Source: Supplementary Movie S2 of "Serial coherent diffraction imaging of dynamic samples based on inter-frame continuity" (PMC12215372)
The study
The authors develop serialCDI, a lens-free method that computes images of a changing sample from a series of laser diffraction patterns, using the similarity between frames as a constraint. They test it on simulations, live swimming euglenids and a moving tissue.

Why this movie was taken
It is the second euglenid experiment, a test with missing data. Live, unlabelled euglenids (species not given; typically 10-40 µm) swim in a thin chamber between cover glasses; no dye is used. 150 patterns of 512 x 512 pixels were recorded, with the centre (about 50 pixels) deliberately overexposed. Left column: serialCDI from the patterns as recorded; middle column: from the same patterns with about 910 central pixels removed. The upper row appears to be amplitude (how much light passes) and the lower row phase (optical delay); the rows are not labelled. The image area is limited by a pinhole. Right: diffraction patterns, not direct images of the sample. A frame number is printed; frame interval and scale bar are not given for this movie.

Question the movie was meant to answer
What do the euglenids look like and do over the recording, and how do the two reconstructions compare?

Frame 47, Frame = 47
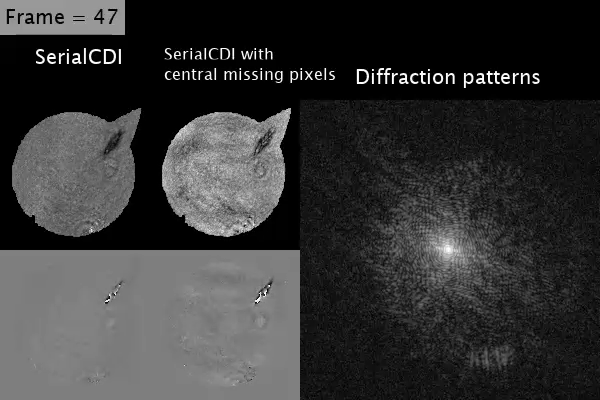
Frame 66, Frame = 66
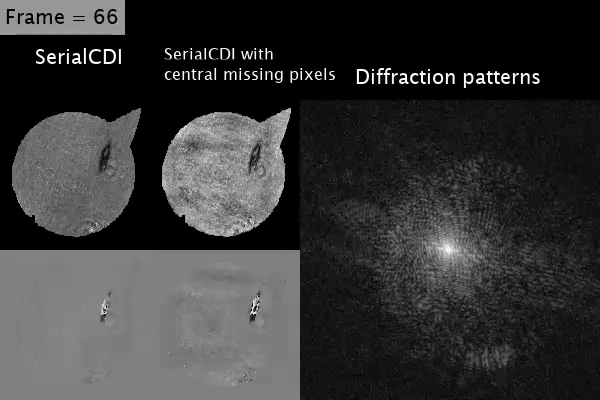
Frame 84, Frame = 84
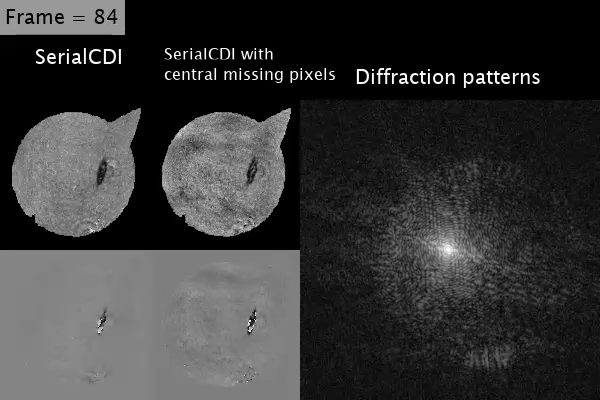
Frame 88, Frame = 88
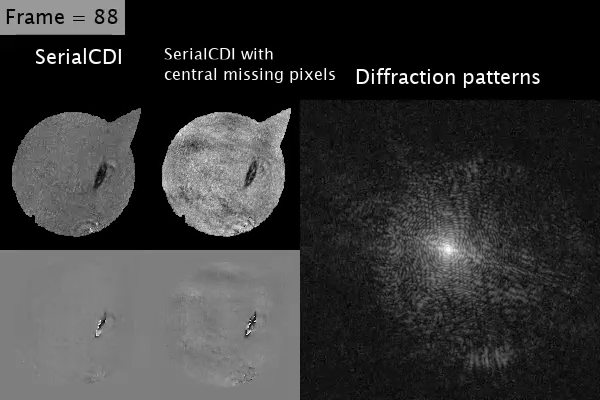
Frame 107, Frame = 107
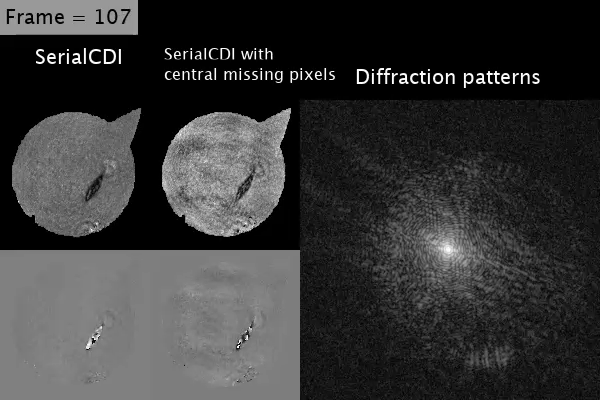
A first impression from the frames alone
The cell's apparent length changes too much for the small helix angle to explain by tilt alone. Frames: the visible spindle shortens by about a tenth toward frame 84, its rear gaining on its front, then lengthens by about a fifth by frame 107, without clear opposite changes in width. The earlier notes preferred out-of-plane tilt. Geometry: a 10 percent foreshortening needs about 26 degrees of tilt and 20 percent about 37 degrees, while a 12 degree tilt gives only about 2 percent. Inference: the same 11-14 degree helix cannot account for the length change unless its axis is itself steeply inclined (about 25 degrees), which would carry the cell through considerable depth in a thin chamber. Otherwise the thin rear drops below detection, phase overlap with the ringed body hides it, or the pellicle really shortens the cell. The shortening coincides with the close pass, so a contact response is possible but unproven.

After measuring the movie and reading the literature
Swimming cell looks shorter when it tilts
One swimming euglenid looks about one tenth shorter and then longer again, most likely because it corkscrews along a path that slopes through the depth of the chamber, and not because it touches the ringed object beside it, although its tilt could not be measured directly.

Tilt could not be measured directly, so the cause below is an inference from one cell in this movie and a moderate repeat in one cell of another.

The length change itself is there. In the left amplitude panel the spindle measures 32.7 px at frames 66-72, 29.1 at 80-86 and 34.5-35.1 at 107-120, with width near 10 px throughout. With wider fixed windows the dip is 6-8% at all five amplitude thresholds; the later rise is 10% when the faint ends are included and 13-18% otherwise, so part of the rise is a detection effect. Phase length agrees at three of five thresholds; at the two highest the wrapped phase breaks up and no dip is seen.

The reader's geometry is right: an 11-12 degree cone around an axis lying in the image plane cannot do this. A sloping axis can. Heading swings with a period near 66 frames and length follows about a quarter period later in three of four measures. The cycle exceeds autocorrelated noise in the two phase records (p = 0.009 and 0.002) and nearly so in left amplitude (p = 0.057). The fits ask for a slope of about 20 degrees (31 in missing-data phase); the poor missing-data amplitude gives the opposite sign. Whole-cell focus drifts one way in both reconstructions, from +22 to -13 and from +20 to -3. The chamber, about 300 um deep, allows this, and the authors' own tracks for the first experiment cover much of that depth.

Several checks went against or failed. Front focus sits at or above rear focus in most windows, the wrong sign for a cell descending head-first, although the difference changes in the right direction. The per-frame debris control scattered. Speed is lowest at different times in amplitude and phase. Away from the ring, the cycle appears in two of four measures.

Contact is unlikely. The ring refocuses to a compact spot at -80 to -140 in seven of eight averaged windows, far from the cell near zero; the distance in micrometres rests on an assumed pixel size.

In S1, one cell shows the same lag at two of three thresholds, explaining only a quarter to two fifths of the length variance.

Overlap with the ring and loss of faint ends probably add to the change, and a few percent of real shortening is not excluded. Helical swimming is stated by the authors for S1 and known in Euglena gracilis. This is an ordinary projection effect, not reported for this movie, and I score it low.

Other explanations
Contact response to the ringed body, about 4%. Against: refocusing collapses the ring to a compact spot, best at z -80 to -140 in 7 of 8 averaged windows (2 reconstructions x 4 time windows; the eighth, left panel frames 120-131, gave +260, although its brightest spot was near -120), while the cell lies within about 30 of 0. With the assumed scale that is at least about two body lengths in depth. The peak is broad, and a lens-like body could imitate part of the shift.
Overlap with the ring hiding the rear, as sole cause, about 9%; contributor, likely. For: the ring lies by the rear at frames 78-98, and the second-turn cycle is seen in only 2 of 4 measures. Against: phase lag and the S1 repeat.
Faint ends lost below threshold, as sole cause, about 5%. Against: the dip is 6-8% at 5 of 5 amplitude thresholds. It does contribute to the later rise.
Real pellicle shortening (metaboly), about 5%. Against: flat width and the phase lag. A few percent is not excluded.
Roll of a curved body about an in-plane axis, about 2%: normally two length maxima per turn (inference); may add to the effect.

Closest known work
Nearest opened: PMC12215372 (source): same method and organism type, helical motion and 3D tracks for S1; no length or tilt for S2. PMC8075587 (passages opened): E. gracilis follows generalized helical trajectories with rotation about its long axis; the model cell, 42 um long, closes a turn in about 24 beats. Same motion; apparent length in coherent diffraction images is not treated in the passages read. Here a heading wobble of 0.31 cycles/frame over a 66-frame turn gives about 20 wobbles per turn; that it is the flagellar beat is inference. PMC11588070 (passages opened): flagellar beat states and helical klinotaxis; no apparent length in those passages. Not opened: PMC11051601, PMC11170804 (holographic tracking; abstracts only). Rossi 2017 and Noselli 2019 were not found by search and are known here only as references in a check. What is left as new: only this movie's length record and the ring's depth, both ordinary.

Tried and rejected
First length table used a wrongly cut panel, redone in a check. First ring and debris windows were misplaced, so those parts of checks are not used; checks use the corrected places. The text output of a check did not return. Front-versus-rear focus did not give a clean tilt; the per-frame debris control failed. Speed gave opposite answers in amplitude and phase. Largest-object tracking in S1 jumped to other objects and was replaced by local tracking. My first draft gave the dip as 8-9% at middle thresholds; the values in a check give 6-8%.

